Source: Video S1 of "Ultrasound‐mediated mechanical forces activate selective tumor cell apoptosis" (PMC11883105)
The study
The authors expose cultured human tumor cells and normal cells to low-frequency ultrasound (33 kHz in most of the culture work, pulsed 1 s on and 1 s off), and ask how the cells respond and whether the mechanosensitive channel Piezo1 and calcium are involved.

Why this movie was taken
It is part of an intracellular calcium assay. According to the caption, the cells are MDA-MB-231 (human breast tumor line); a companion movie shows MCF10A normal breast epithelial cells. The file was matched by its number and caption; no cell name is printed in the frames. Cells were loaded with the calcium-sensitive dye Cal-520 AM for 1 h (green, brighter when calcium rises), then kept in fresh medium for 30 min before ultrasound treatment. Single panel, 19 frames, printed clock 00:00 to 04:30 min, so about 15 s apart if evenly spaced. The exact moment ultrasound starts is not marked in the frames shown. Scale bar 50 µm.

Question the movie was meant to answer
Does the calcium dye signal in these cells change over time with ultrasound treatment, and if so, when and in which cells?

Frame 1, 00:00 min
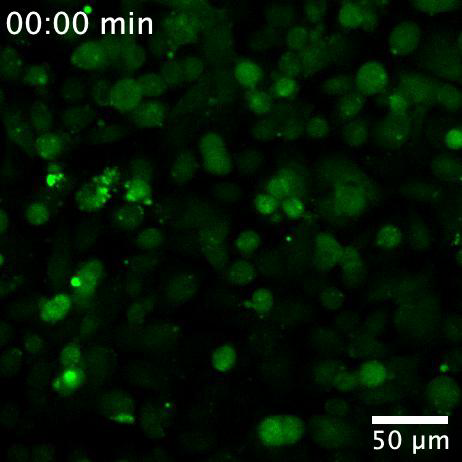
These human breast tumor cells, MDA-MB-231 according to the caption, hold cytosolic calcium near 100 nM, as mammalian cells generally do, against roughly millimolar calcium outside. Pumps in the plasma membrane and endoplasmic reticulum maintain that gradient, so even a brief channel opening can raise calcium sharply. Piezo1 is such a channel: membrane tension opens it and lets calcium in, and in other cells release from internal stores can amplify the entry. The experiment asks whether low-frequency ultrasound supplies enough mechanical force to trigger this. Cellular esterases trap Cal-520 inside, where calcium binding brightens it.

At this first time point most cells look to be at a low calcium level, with weak, diffuse dye signal through the cell body and no group of neighbours lit together. Baselines differ: compact, rounded cells about 15–20 µm across outshine fainter, broader ones, but with a single-wavelength dye, thickness, focus and loading could explain this as well as calcium. A few cells carry intense granules or bleb-like clusters, probably dye sequestered in organelles or stressed, dying cells with poor calcium control. Because ultrasound onset is unmarked, I treat this as a provisional baseline; each cell's change from its own starting signal will be the informative measure.

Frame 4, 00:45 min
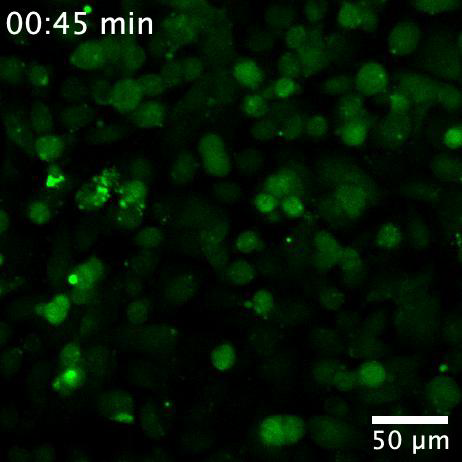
At least two tumor cells have raised their cytosolic calcium, separately and out of step. A cell near the top gains Cal-520 signal from 00:15, reaches about twice its starting level at 00:30 and is back to it by 00:45, a complete transient within about 45 s. A rounded cell in the upper right, more than 100 µm away, is still climbing: its signal is up by more than half at 00:30 and about 2.6-fold at 00:45, through its whole body. Most neighbours stay near their starting levels, so the population has not responded together. Such rises fit channel opening or store release, with pumps then restoring the low level in the top cell, and isolated spontaneous transients are known in cultured cancer cells. With ultrasound onset unmarked, neither cell can be assigned to the stimulus or to Piezo1.

Some of the brightest cells are remodelling their surfaces instead. One granular cell changes outline and shifts its bright clusters, and a cell below it goes from oval to lobed with a small bulge. This looks like actomyosin-driven blebbing, which supports the earlier suggestion of stressed cells. Since it redistributes dye and cell thickness, their local brightness changes are weak evidence for calcium entry.

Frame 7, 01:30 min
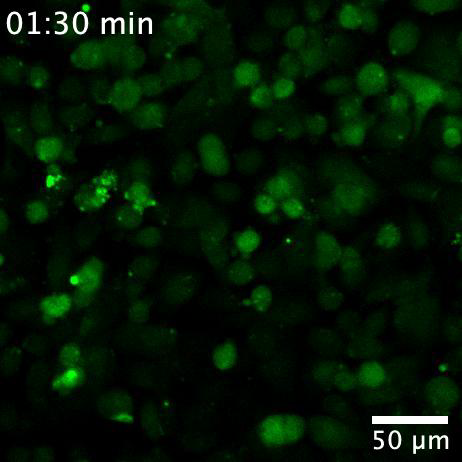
Scattered tumor cells are raising their calcium one by one. The clearest is a spread cell near the upper right edge: its Cal-520 signal is weak through 01:00, slightly higher at 01:15, and about three times its starting level at 01:30 across the cell body and tapering processes. The cell was already faintly visible with much the same outline, so a calcium rise explains the brightening better than rounding up or thickening would. Entry through channels such as Piezo1, store release, or both could fill the cytoplasm within this interval; the dye cannot tell them apart.

Others keep their own timing. A rounded cell just above the brightest granular cluster nearly doubles its signal by 01:15 and is already falling at 01:30. A very faint cell beside the bottom doublet lights up at 01:15 and is gone one frame later, and the rounded upper-right cell stays raised, with a dip at 01:00. A compact cell near the centre brightens at 01:30; its outline shifts, but its total signal nearly doubles, so rearranged dye alone is a poor explanation. Most neighbours hold steady, so these are scattered single-cell events rather than a synchronous or spreading response, and they cannot yet be tied to ultrasound. The granular and lobed cells keep reshaping their surfaces, probably through continued actomyosin contraction.

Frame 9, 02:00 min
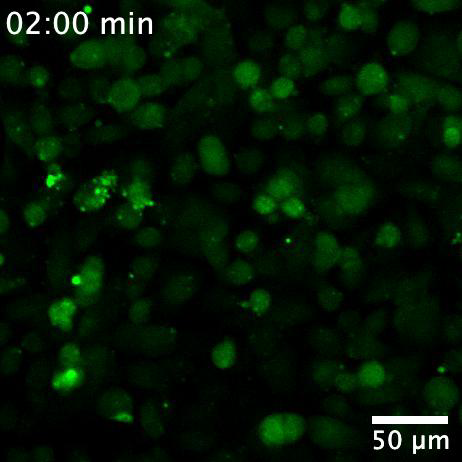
Several tumor cells are clearing calcium from their cytoplasm, so the signal raised at 01:30 does not last. The spread cell near the upper right edge loses a little Cal-520 signal by 01:45 and is faint again by 02:00, with its outline still traceable. The compact cell near the centre falls faster, within one 15 s interval, and the rounded cell on the left just above the brightest granular cluster comes back near its starting level. The rounded cell below and to the left of the spread one also drops within 15 s, ending about a minute of raised, fluctuating calcium. So some cells make a short spike and others a longer elevation.

Plasma-membrane and endoplasmic-reticulum calcium pumps probably do the clearing, once channel entry or store release stops. Bleaching fits poorly, because most neighbours hold steady. Dye escaping through a ruptured membrane is also less likely, since these cells return to roughly their earlier levels.

No new group of cells lights up, so the signalling remains scattered, with no visible population-wide response. The lobed cell on the left keeps reshaping.

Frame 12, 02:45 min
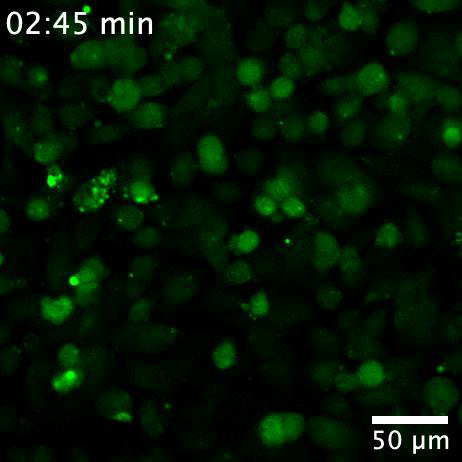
Most of the tumor population remains near its resting calcium level while a few cells spike alone and others reshape their surfaces. The spread cell near the upper right edge, which cleared its transient by 02:00, stays faint, so it has not begun repeating calcium spikes.

The compact cell near the centre has: its Cal-520 signal is low at 02:15, higher at 02:30 and again nearly doubled at 02:45, close to its 01:30 peak. A dimmer bulge now projects from its side, but its total signal also about doubles, which favours renewed calcium entry or store release over rounding or thickening. Near the bottom edge, a spread cell too faint to see at rest shows its whole outline at 02:30 and vanishes again by 02:45. That is a spike within about 30 s, and it reveals how many quiet cells lie almost unseen between the bright ones.

The lobed cell on the left keeps changing outline and broadens sideways, while a granular cell above it becomes more compact and rearranges its bright edge clusters. Actomyosin contraction pushing out and retracting blebs probably drives both. Most other cells hold steady, so no synchronous response to ultrasound is visible.

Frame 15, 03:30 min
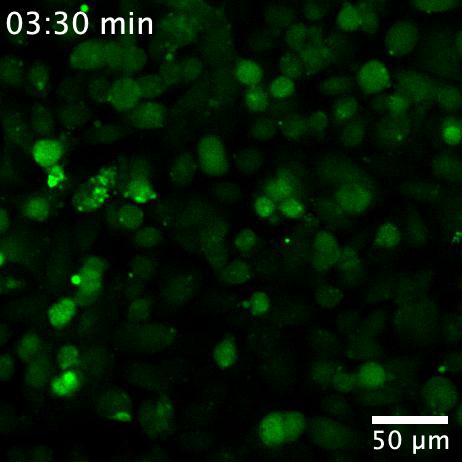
Several tumor cells on the left side of the field have raised their calcium close together in time, the nearest thing yet to a local group response. A rounded cell just above the brightest granular cluster holds a moderate level through 03:15, then its Cal-520 signal doubles across the whole body at 03:30 while its outline barely changes, which favours a calcium rise over thickening. A spread cell at the left edge brightens from 03:15, and a few faint cells toward the lower left become clearer by 03:30, as does one near the bottom edge.

Two of these are repeats: the rounded cell also spiked at 01:15, and the bottom cell at 02:30. Their part may therefore be ongoing spontaneous activity, whereas the left-edge and lower-left cells are the newer responders. Neighbours might be passing on a signal such as released ATP, or independent transients may coincide; no travelling wave is visible, and most of the rest of the field stays steady.

The compact central cell was dim again by 03:00, completing a second brief transient, although its bulge disappeared too. The lobed cell on the left draws into a smoother oval, probably by actomyosin contraction.

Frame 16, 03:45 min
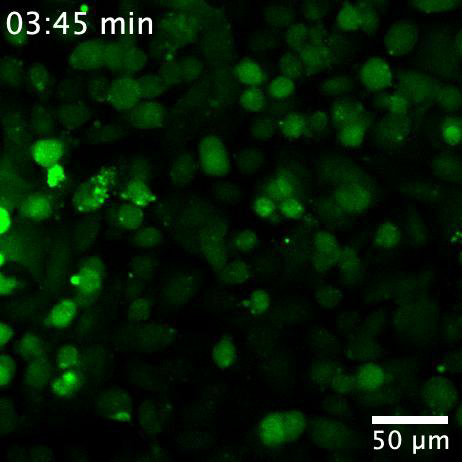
Calcium signalling has become a clustered response: a strip of adjoining tumor cells along the left edge, over about 100 µm, raises cytosolic calcium within one 15 s interval. One cell cut off by the edge jumps about fivefold to among the brightest in the field, several below it brighten, and the faint spread cells between them gain Cal-520 signal too. Cells farther up that edge change much less, apart from one in the corner that also flashed earlier, which argues against uneven illumination.

This strengthens the case for neighbour-to-neighbour signalling, perhaps ATP released by a stressed or damaged cell outside the view acting on purinergic receptors. In other work MDA-MB-231 cells released ATP and raised calcium to it through P2Y2 receptors (PMC4406012). A local mechanical stimulus opening channels such as Piezo1 would also fit, and 15 s sampling cannot show a wave's direction.

Two compact cells in the upper right brighten separately, one of them the cell that was raised from 00:30 to 01:30, so spontaneous activity probably continues there. The cell near the bottom edge dims again, consistent with a short transient, and the rounded cell that jumped at 03:30 stays high. Most other cells hold steady, so the response remains regional.

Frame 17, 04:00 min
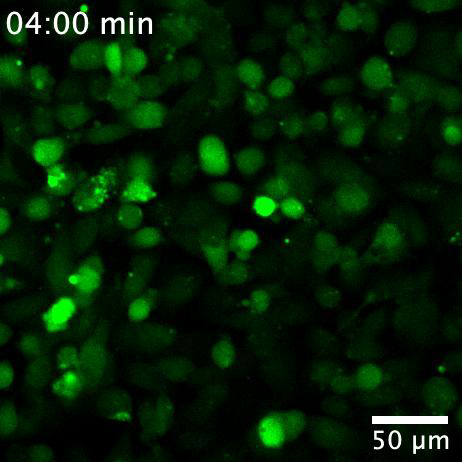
Calcium signalling has moved inward from the left edge, the first sign of a spreading wave. Most edge cells that rose at 03:45 are already clearing calcium, while tumor cells farther in gain Cal-520 signal: part of the upper-left cluster, a large oval cell and its faint neighbour near the centre, compact central cells, several cells in the left interior and one of the bottom doublet. About 40% of the distinguishable cells are now raised. The main group reaches almost 200 µm from the edge, and a spread cell on the right, about 250 µm away, is starting to brighten. Most of the right half stays steady, arguing against uniform, simultaneous activation.

The order gives a direction, although the patchy front may include independent transients. Its far edge advanced at roughly 10 µm/s. That would suit diffusing ATP with purinergic receptors and store release: wounded lung epithelial tumor cells relay calcium this way, without needing gap junctions (PMC2857883). Gap junctions or a spreading mechanical stimulus remain possible here. Skipped cells may differ in receptors or refractoriness.

The strongly brightened lobed cell in the lower left also extends a bulge. Its total signal about doubles, so calcium has probably risen there, perhaps with contraction. Ultrasound or Piezo1 could be the trigger, but neither is established here.

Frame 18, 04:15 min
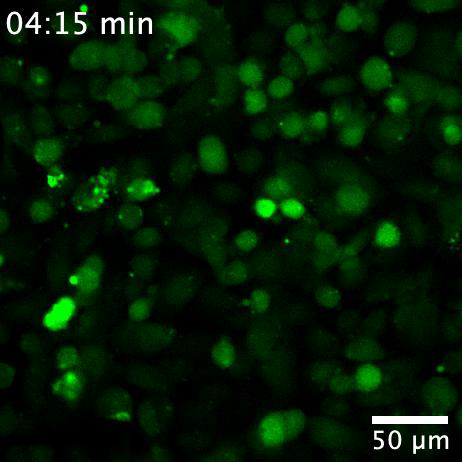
The calcium wave continues away from the left edge, and the tumor cells behind it are recovering. About four-fifths of the cells raised at 04:00 have lost more than half of their added Cal-520 signal within 15 s, including the upper-left cluster, the oval cell and its faint neighbour, and many left-interior cells. Pumps probably clear the calcium as entry or store release stops. One granular cell loses its diffuse signal but keeps its bright clusters, which fits dye held in organelles or blebs.

Ahead of them, several compact cells in the upper centre and scattered cells on the right brighten, mostly 170–240 µm from the left edge. The middle of the newly responding group has moved about 90 µm, near 6 µm/s, while its far edge gained less, so whether the patchy front is slowing is uncertain. A diffusing messenger such as ATP would suit this pace, though relay is unproven. A cell near the top also brightens, behind the front; it flashed at 00:30, so this may be its own repeat.

The spread cell on the right becomes compact and bright. Its total signal has more than doubled since 03:45, so contraction alone is unlikely to explain it. The central bright pair and the lobed lower-left cell stay high, so recovery varies. This sequential response argues against uniform simultaneous activation, but its trigger remains unknown.

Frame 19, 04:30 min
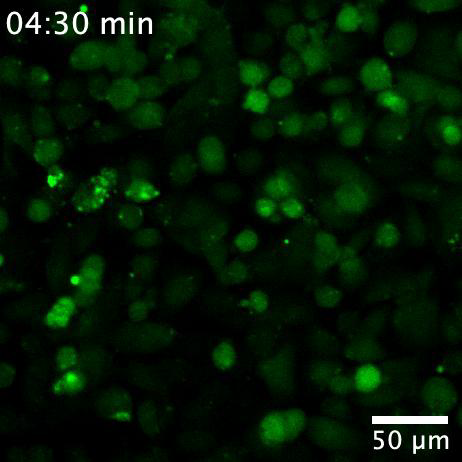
The calcium response is subsiding as the tumor cells ahead of the earlier wave recover too. The central pair, still high at 04:15, loses much of its Cal-520 signal within 15 s, as do the cell near the top, a small compact cell in the upper centre and a rounded cell to the right of the pair. That last cell dims while staying compact, so thickness alone cannot explain its earlier brightness; pumps have probably outpaced calcium entry or release.

New activity is sparse: a spread cell in the lower centre brightens modestly, a rounded cell in the lower right that rose at 04:15 gains a little more, and no clear front reaches farther right. A diluted or degraded messenger such as ATP, or refractory cells, could explain the fading.

Two upper cells brighten as one grows small protrusions and the other elongates. Their total signal rises as well, so calcium is probably up and contraction may accompany it. The brightest lower-left cell dims and becomes lobed.

Overall, scattered transients preceded one late, regional, mostly brief wave; its link to ultrasound or Piezo1 remains untested here.

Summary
MDA-MB-231 cells keep cytosolic calcium low by pumping it out or into stores, so opening channels or releasing stores produces a rapid Cal-520 rise that pumps can reverse. From 00:00 to about 03:15, most cells stayed near baseline while single cells flashed out of step: one near the top at 00:30, a rounded upper-right cell from 00:30 to 01:30, a rounded cell on the left at 01:15, and most clearly a spread cell near the upper right edge that lit at 01:30 and was faint by 02:00. A compact central cell spiked twice, at 01:30 and 02:45. A few granular or lobed cells remodelled their surfaces, probably through actomyosin contraction.

At 03:30 several cells on the left rose close together, and at 03:45 adjoining cells along the left edge rose. The response reached the left interior and centre at 04:00, when about 40% of distinguishable cells were raised, then some upper-centre and right-hand cells at 04:15, while most cells behind it recovered. By 04:30 it was subsiding, though scattered cells were still brightening. This sequence suggests a patchy intercellular wave travelling roughly 5–10 µm/s. A diffusing messenger such as ATP is plausible: MDA-MB-231 cells release ATP and respond to it (PMC4406012), and ATP carries such waves in other epithelial tumor lines (PMC2857883). The movie does not identify the carrier.

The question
The movie answers this partly. Cal-520 signal does change: scattered single cells brighten from 00:15 onward, then many cells rise in a late response from 03:30 to 04:15, starting on the left and moving inward. The 03:30, 04:00 and 04:30 frames show onset, strong activity and substantial recovery. Many cells, especially on the right, change little, so there is no sustained population-wide rise.

In the companion MCF10A movie, also with ultrasound treatment, single cells flash but no wave appears, and fewer than one in ten cells is raised at any time. Those cells are much sparser, however, which by itself could hinder a relay.

Whether ultrasound caused the wave is not answered. Its onset is unmarked, and neither file is an untreated or Piezo1-blocked control. Focused ultrasound can start an ATP-dependent calcium wave in invasive prostate tumor cells (PMC7325310), but at about 50–100 µm/s (PMC5545605), much faster than here. Shape changes also confound some brightening, although dim, outline-stable cells that flash and recover are good evidence for calcium.

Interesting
1. Touching cells respond differently. In the bottom doublet, one cell brightens strongly at 04:00 while its partner barely changes. Receptor levels, refractoriness or weak coupling could differ. The difference is clear, its cause uncertain. Test with uniform ATP, gap-junction blockers and receptor staining.

2. The late response appears to enter from the left edge, so a damaged cell or local mechanical source outside the view could have released a messenger. Direction is moderately certain, the source a guess. Test with a wider field, faster imaging, medium flow, apyrase or P2 receptor blockers, and a membrane-damage dye.

3. Some calcium rises coincide with reshaping: the bright lower-left cell bulges at 04:00 and is dimmer and lobed at 04:30. Its total signal doubles and returns, so concentrated dye alone is unlikely; calcium may drive contraction, or contraction may open channels. Confidence in either order is low, because the same cell reshaped for minutes without a lasting rise. Test with a ratiometric calcium sensor plus a membrane marker, with and without myosin inhibition or calcium chelation.

